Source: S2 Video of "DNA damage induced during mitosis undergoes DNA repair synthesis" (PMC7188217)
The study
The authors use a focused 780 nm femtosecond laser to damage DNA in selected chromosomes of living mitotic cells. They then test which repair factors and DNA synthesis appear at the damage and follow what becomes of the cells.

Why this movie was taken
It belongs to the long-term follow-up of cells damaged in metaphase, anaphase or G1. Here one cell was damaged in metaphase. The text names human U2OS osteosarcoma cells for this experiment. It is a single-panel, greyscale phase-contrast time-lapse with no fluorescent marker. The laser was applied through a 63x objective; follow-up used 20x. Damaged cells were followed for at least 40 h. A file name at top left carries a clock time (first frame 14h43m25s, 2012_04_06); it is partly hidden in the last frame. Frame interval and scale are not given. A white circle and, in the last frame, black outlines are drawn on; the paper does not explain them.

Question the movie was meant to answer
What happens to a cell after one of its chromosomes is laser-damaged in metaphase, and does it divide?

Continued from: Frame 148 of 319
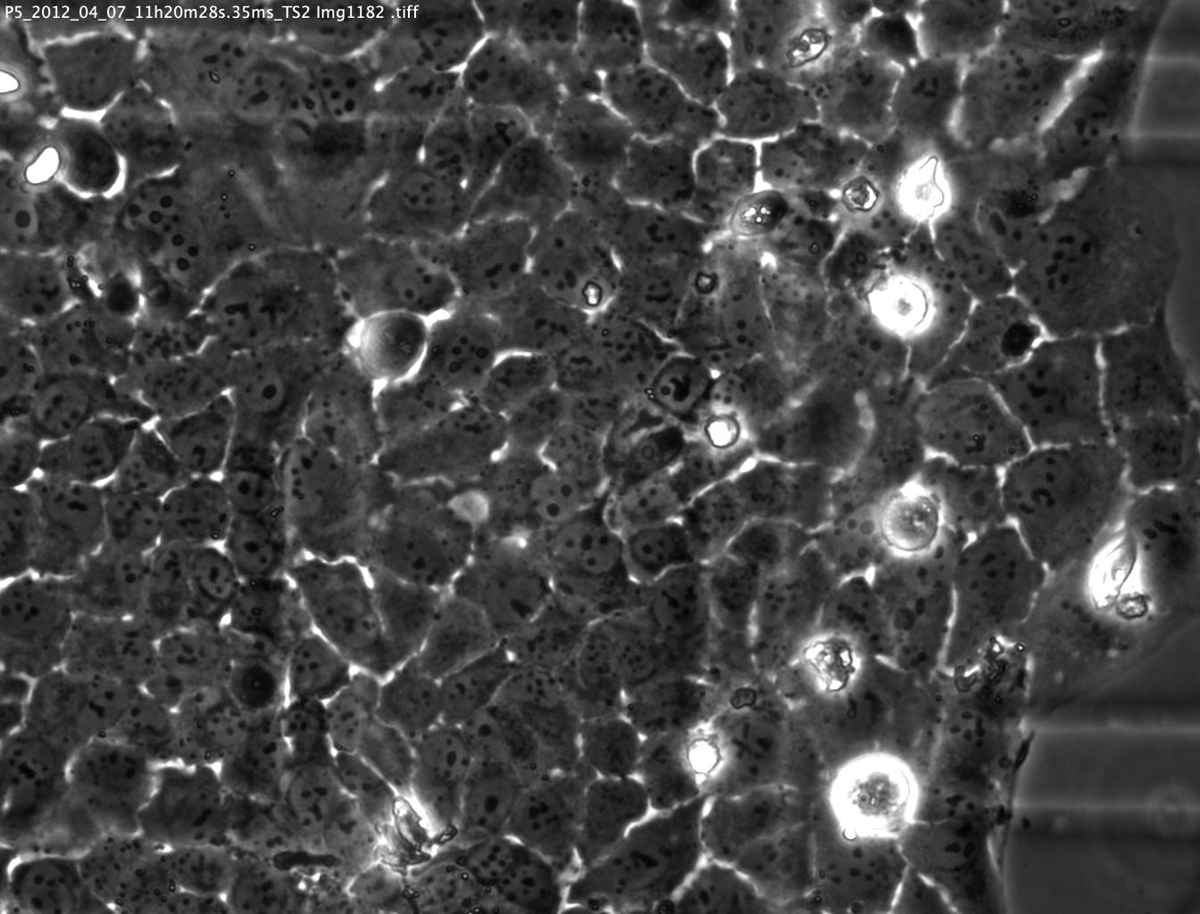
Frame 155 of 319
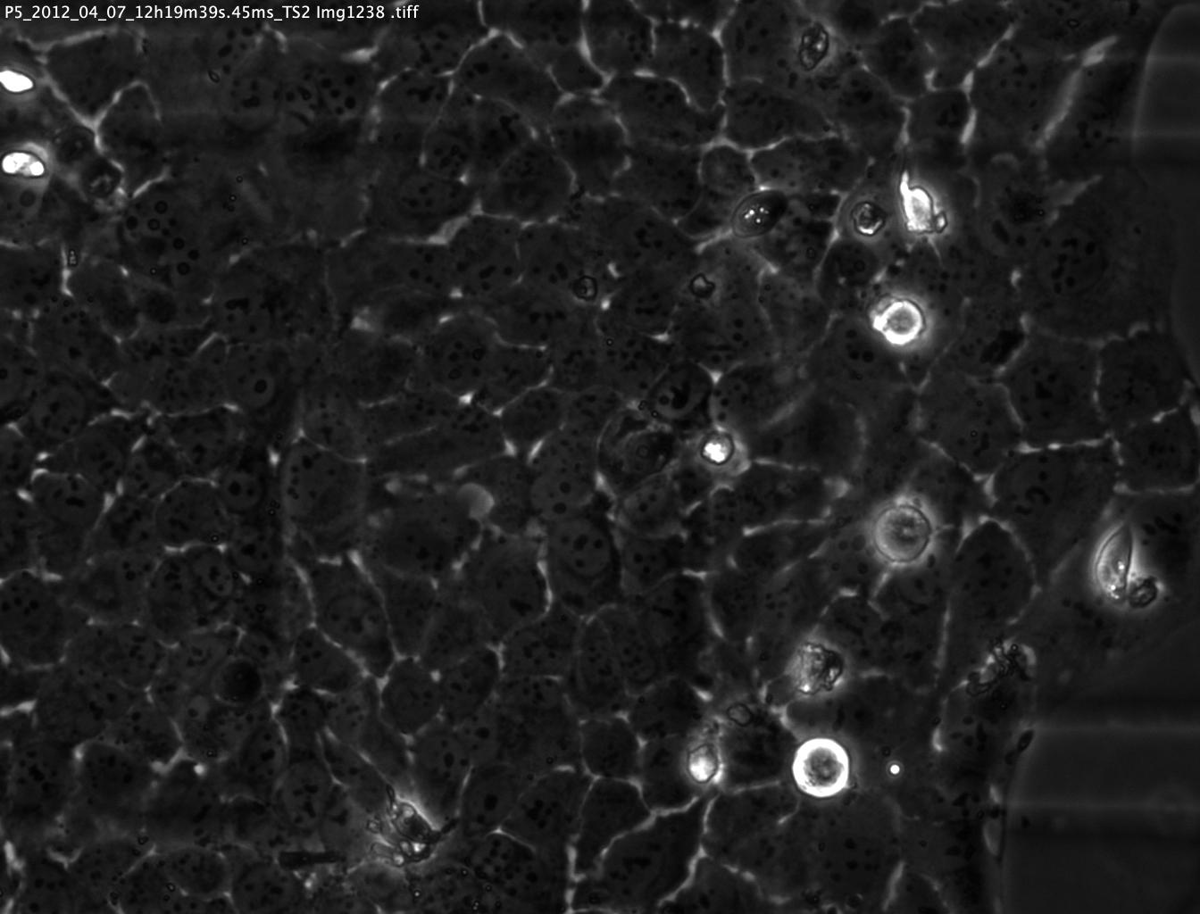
The domed interior cell has divided. A bright bar, very probably the metaphase plate seen edge-on, lies across it by 11:28; it is elongated by 11:37, and two rounded daughters with blebs lie in its place by 11:45. They darken and spread back into the sheet by about 12:11. Anaphase to respreading thus takes well under an hour, so a visit to mitosis can be brief here, and the speed argues for an unhindered spindle checkpoint in this cell.

The large granular cell near the lower free edge is losing its attachments and shrinking, probably dying. It stretches into an oval by 11:28 and has an irregular outline at 11:45, as if still tethered on some sides. It then rounds up and contracts to a clearly smaller sphere by 12:19, having moved inward from its earlier position. A small vesicle rides on its surface before a separate bright body appears beside it, probably a shed bleb. Actomyosin contraction and loss of volume probably drive this; no plate or furrow supports mitosis.

Other round bodies persist without cleaving. No circle marks the damaged cell's daughter, but the flat cells in its area remain largely interphase.

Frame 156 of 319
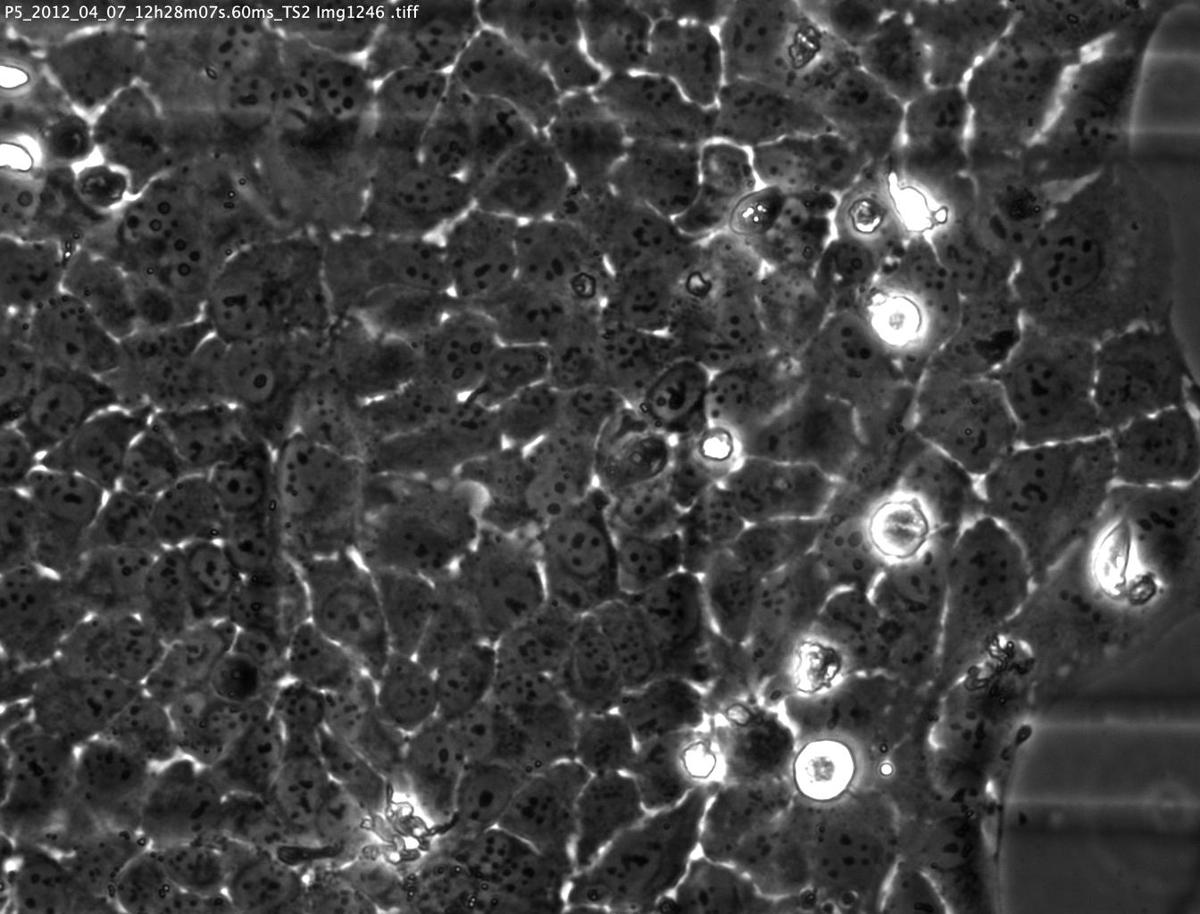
The sheet changed little in these eight minutes. The cell-free area brightens too, so the brighter spheres reflect exposure and a slight focus change rather than new rounding. Flat cells keep their borders and dark nucleoli, as in interphase. No circle is drawn, but the circled daughter is still recognisable between two pieces of debris and stays flat with nucleoli. The pair born from the domed interior cell goes on flattening.

The dying cell that contracted by 12:19 keeps about the same diameter and a smooth outline, so its rapid contraction seems to have paused without bursting or respreading. The small body beside it remains separate, consistent with a shed bleb.

A second round cell, higher up and toward the free edge, now shows a narrow band across its middle. This could be a metaphase plate seen edge-on, but the band is streaky and the sharper focus may simply reveal its contents. Mitosis is therefore possible but unproven; a cleavage furrow followed by two daughters would settle it, whereas persistence or shrinkage would favour arrest or death.

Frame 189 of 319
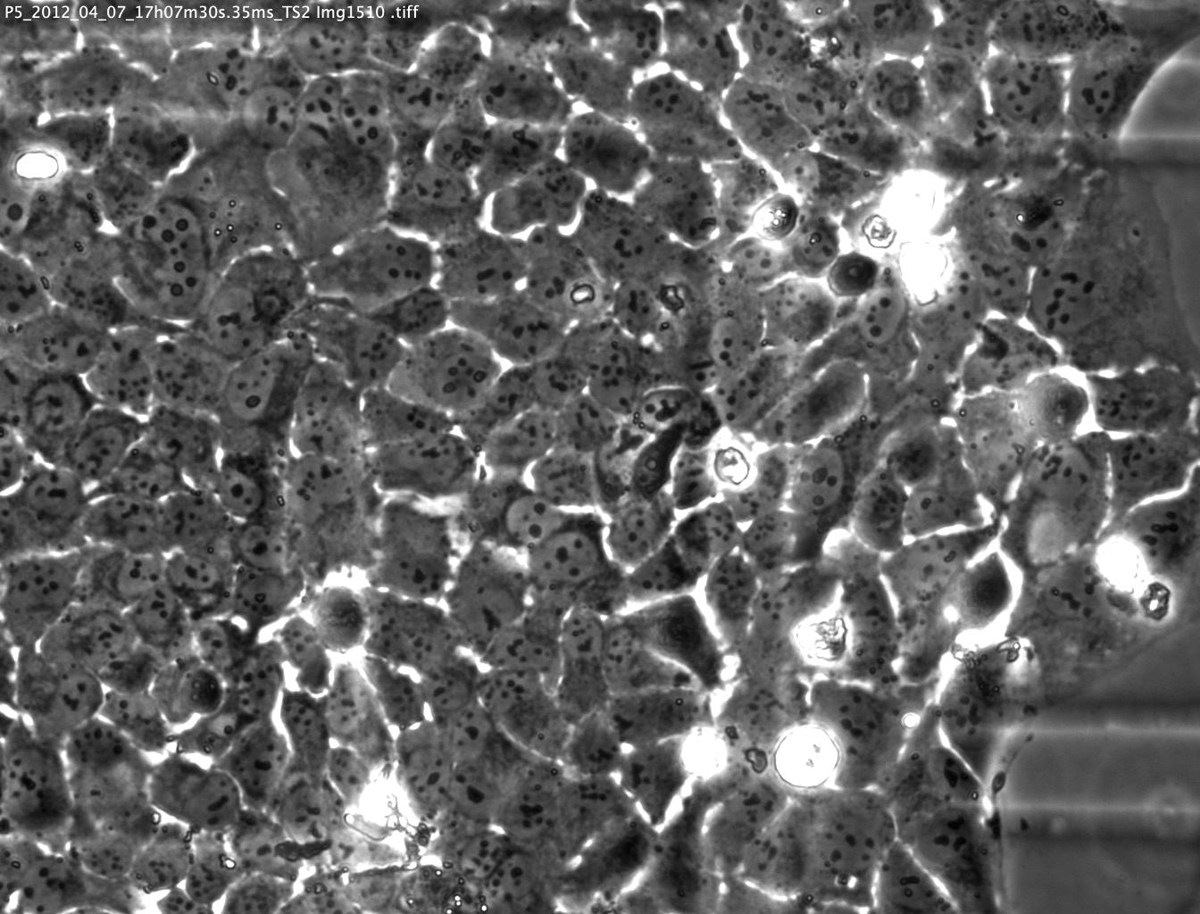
The round cell with the doubtful band has divided, so the mitotic reading of it was right. By 13:10 it is lopsided, with a dark piece beside it. By 14:01 two compact, dark cells lie in its place, and they lose their dense, rounded look over the next two to three hours as they probably respread.

More cells are retracting near the free edge. One becomes thick and dark, with wide gaps around it, at 16:16, and is domed by 17:07, when a second below it has contracted too. Either mitotic entry or early death would loosen adhesion this way; no plate or furrow decides. The elongated refractile body by the edge rounds up between 14:01 and 14:52 without cleaving, while the previously contracted sphere persists, which suits dying cells.

The area circled at 14:01 holds flat cells, and none visibly rounds there by 17:07. At about 26 hours after division, the presumed daughters may be delayed, but their identity is uncertain and cycle length varies, so arrest is unproven.

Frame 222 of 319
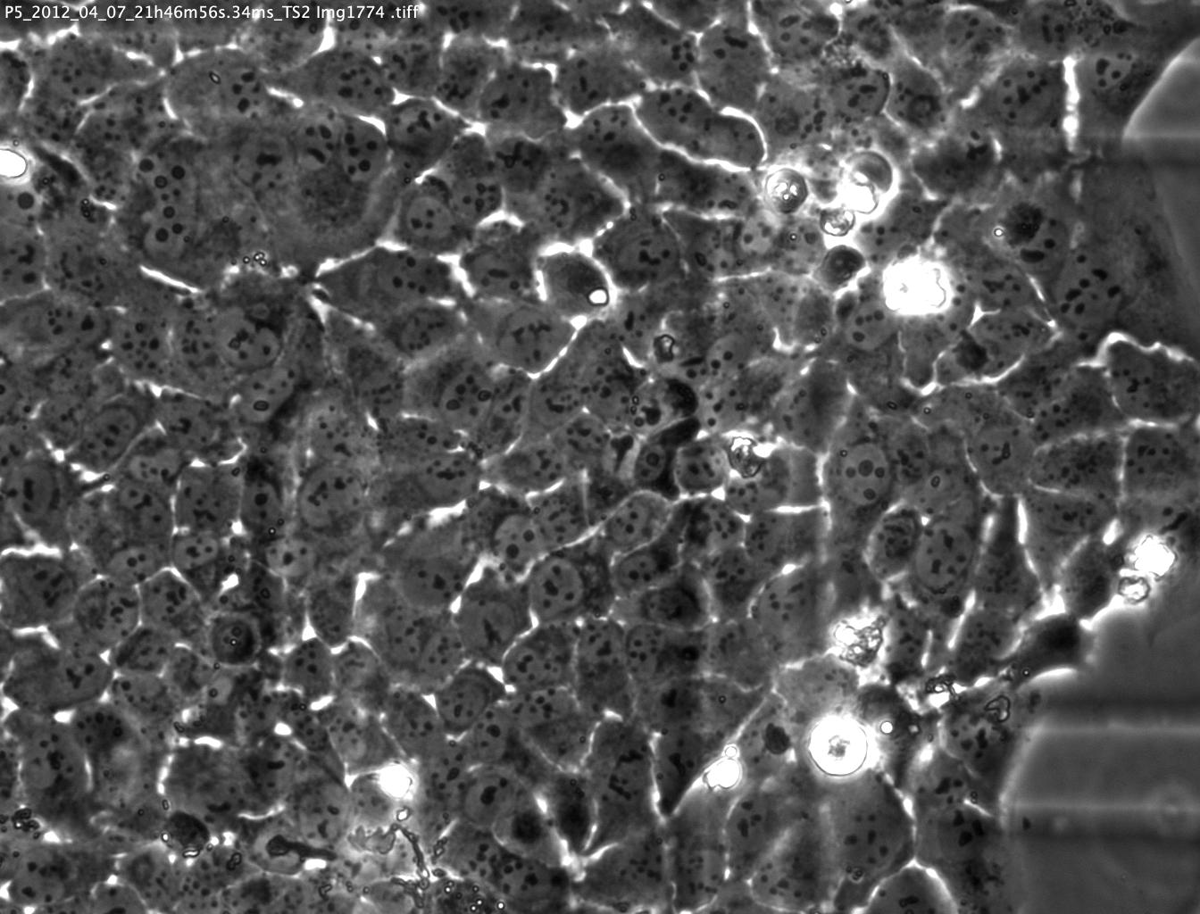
A wave of division has run through the edge region, so the retraction seen at 17:07 now looks like mitotic entry rather than early death. The lower retracted cell rounds by 17:58, with a streak that is probably its metaphase plate, is replaced by a dark cell and a bright neighbouring piece by 18:40, and then flattens. The domed cell above it also gives way to dark, respreading cells. A third cell stays round from 17:58 to at least 19:22 before compact, dark cells replace it by 20:13, suggesting a slower mitosis. A cell at the free margin rounds by 21:04, and two dark cells lie there by 21:46.

The circle at 20:13 still encloses a flat cell with nucleoli. By 21:46 the cell touching it has become thick and dark with gaps around it, resembling mitotic entry. This is very probably a neighbour, because it has bordered the circled daughter since the start, already flat with nucleoli while the two daughters were still respreading. If it divides, it shows that conditions right beside the circled cell permit mitosis.

The persistent sphere remains uncleaved, while one body in the upper cluster dims to a vesicle-like ring by 19:22, probably losing dense contents as it dies.

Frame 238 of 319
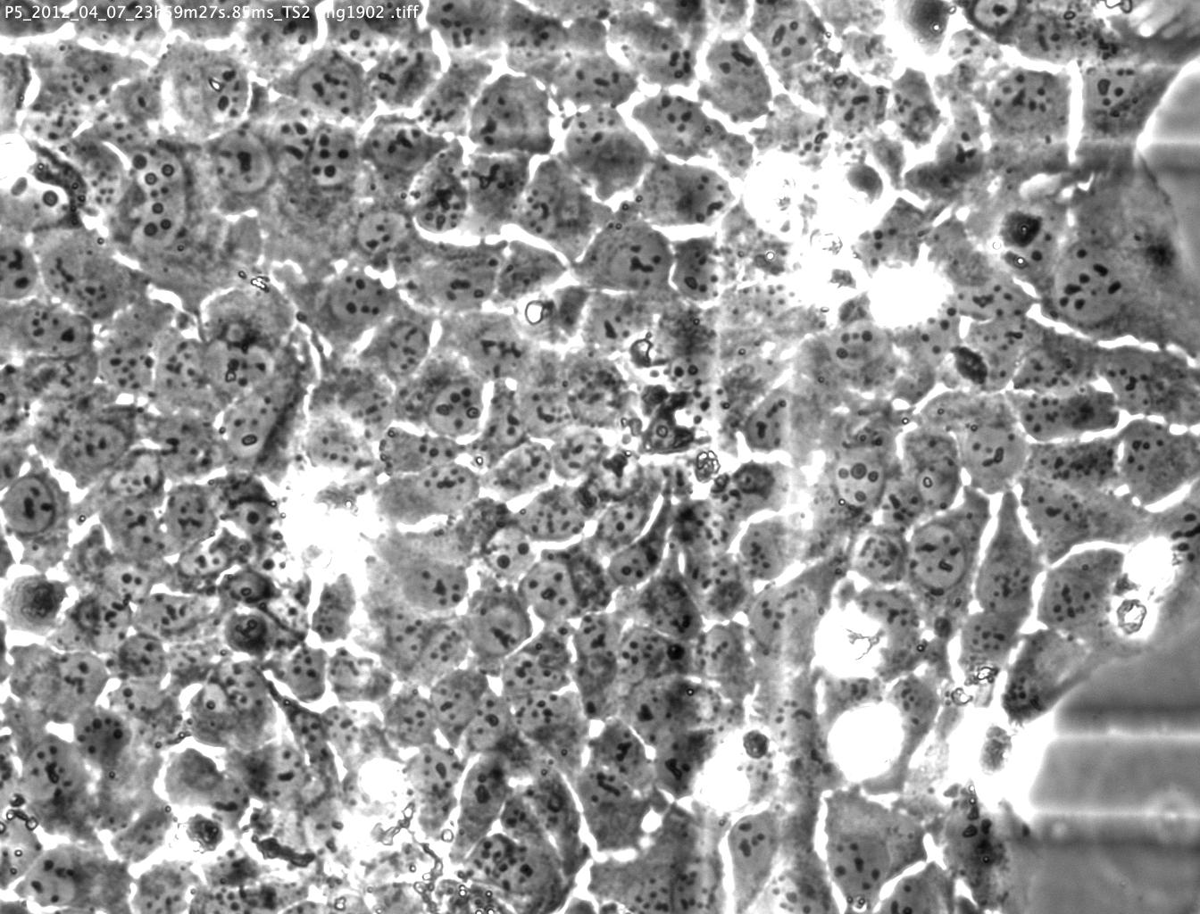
The neighbour that was drawing away from the circled cell was indeed entering mitosis. It is domed by 22:12, fully round by 22:29 and breaks up into refractile lobes by 22:54, probably the blebbing of anaphase and cytokinesis. Two dark cells lie there by 23:03, and they flatten back into the sheet by 23:59. The whole process, about two hours, resembles other divisions here.

The circle at 23:37 encloses the flat interphase cell just beside this pair, with its nucleoli unchanged throughout its neighbour's mitosis. The circled daughter has therefore not visibly divided about 33 hours into the movie, while a cell in contact with it has. Delay or arrest becomes more plausible, but the metaphase neighbour's daughters, born within the same hour, have not divided again either, so slow cycling without damage is possible.

A cell deeper in the sheet goes through mitosis too: it rounds from about 22:54, shows a bar, very probably its metaphase plate, at 23:37, elongates with blebs by 23:45 and has two separated lobes by 23:54. One at the free edge contracts and rounds, probably entering mitosis. The glare at 23:59 is partly exposure, since the cell-free area brightens too. The persistent sphere still has not cleaved.

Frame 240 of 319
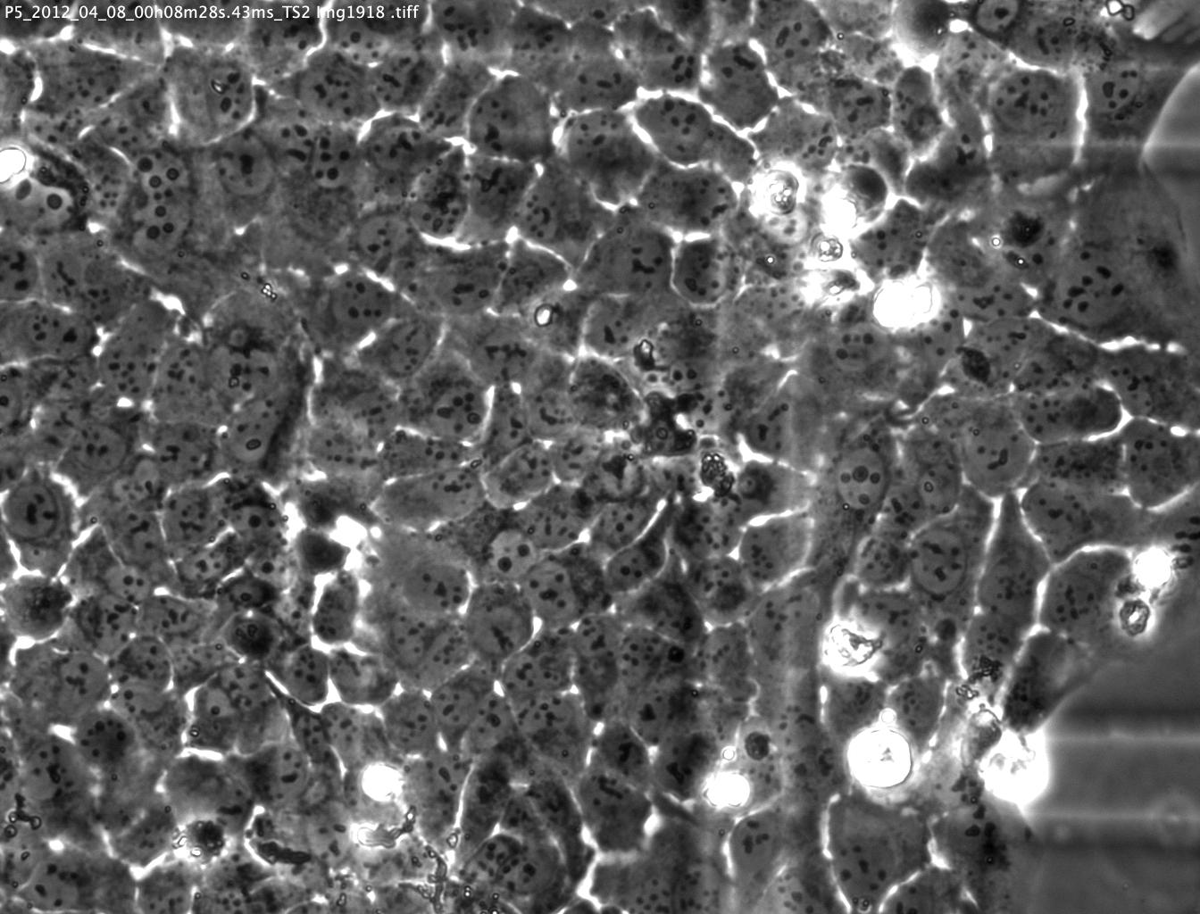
The cell deeper in the sheet has divided. At 23:59 its two lobes were already apart within the glare, and by 00:08 two compact, dark cells with bright pieces between and beside them occupy its place. This matches earlier divisions here: cleavage separates the daughters, which then lose cortical tension and begin to settle. The metaphase plate seen earlier makes the mitotic reading secure, although glare hid the ingressing furrow.

The free-edge cell has become lopsided, with a bright, rounded lobe beside a grey, granular piece. That could be cleavage or blebbing, so its division is unproven.

Exposure has dropped, and the persistent sphere now shows a smooth outline without a furrow, still fitting a dying cell. The small vesicle at its rim may only have been hidden by glare. No circle marks the damaged cell's daughter, but it is recognisable and flat. The cell bordering it below looks darker and thicker than before, perhaps beginning to lose adhesion.

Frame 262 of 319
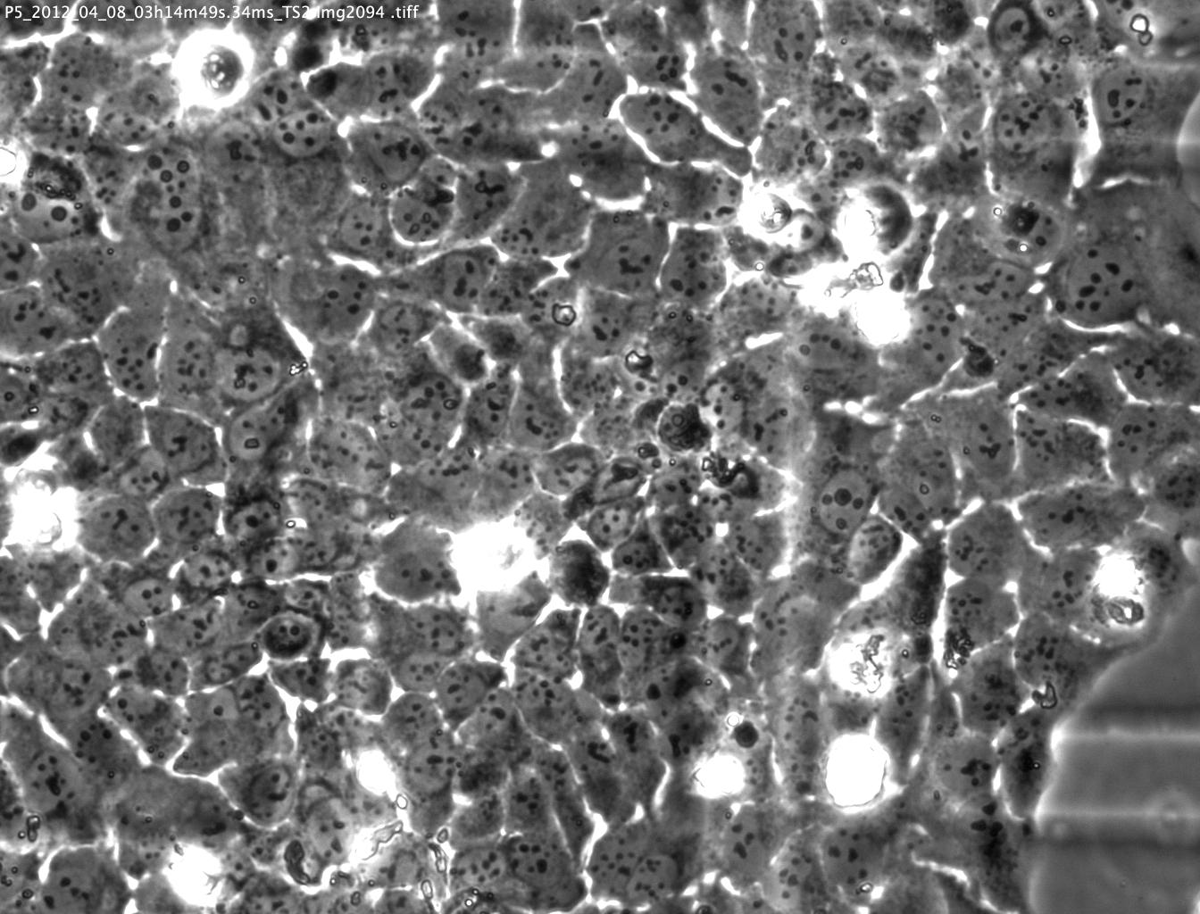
Cells on two sides of the circled daughter have divided while it has not. The many-nucleolied cell just below it darkened and pulled away from about 00:08, was split into a dark and a refractile cell by 01:07, and these were flattening by about 01:50. On its other side, a cell domed by 01:33, became refractile by 02:15 and was two compact, dark cells by 02:57. Both look like neighbours: the first can be followed back as a separate cell with many nucleoli, and the second lies on the far side from where the sister spread. The circles at 01:07 and 01:41 hold the flat cell itself, still in interphase about 36 hours in.

The free-edge cell has probably divided: its lopsided bright body had given way to compact, dark cells by 00:42, which spread along the margin by 02:15. The deeper daughter pair flattened faster, blending in by 00:42. Higher on the edge, another cell rounds by 01:41 and dark cells beside the old debris replace it by 02:15, also suggesting division.

An interior cell with granular, vesicle-filled contents pulls away from 01:33 and stays bright and raised to 03:14; no plate is visible, so death is at least as likely as mitosis. One near the top swells from 01:07 into a smooth sphere around granular contents, with the same ambiguity. A cell near the free edge newly retracts, its fate open, while the persistent sphere remains uncleaved.

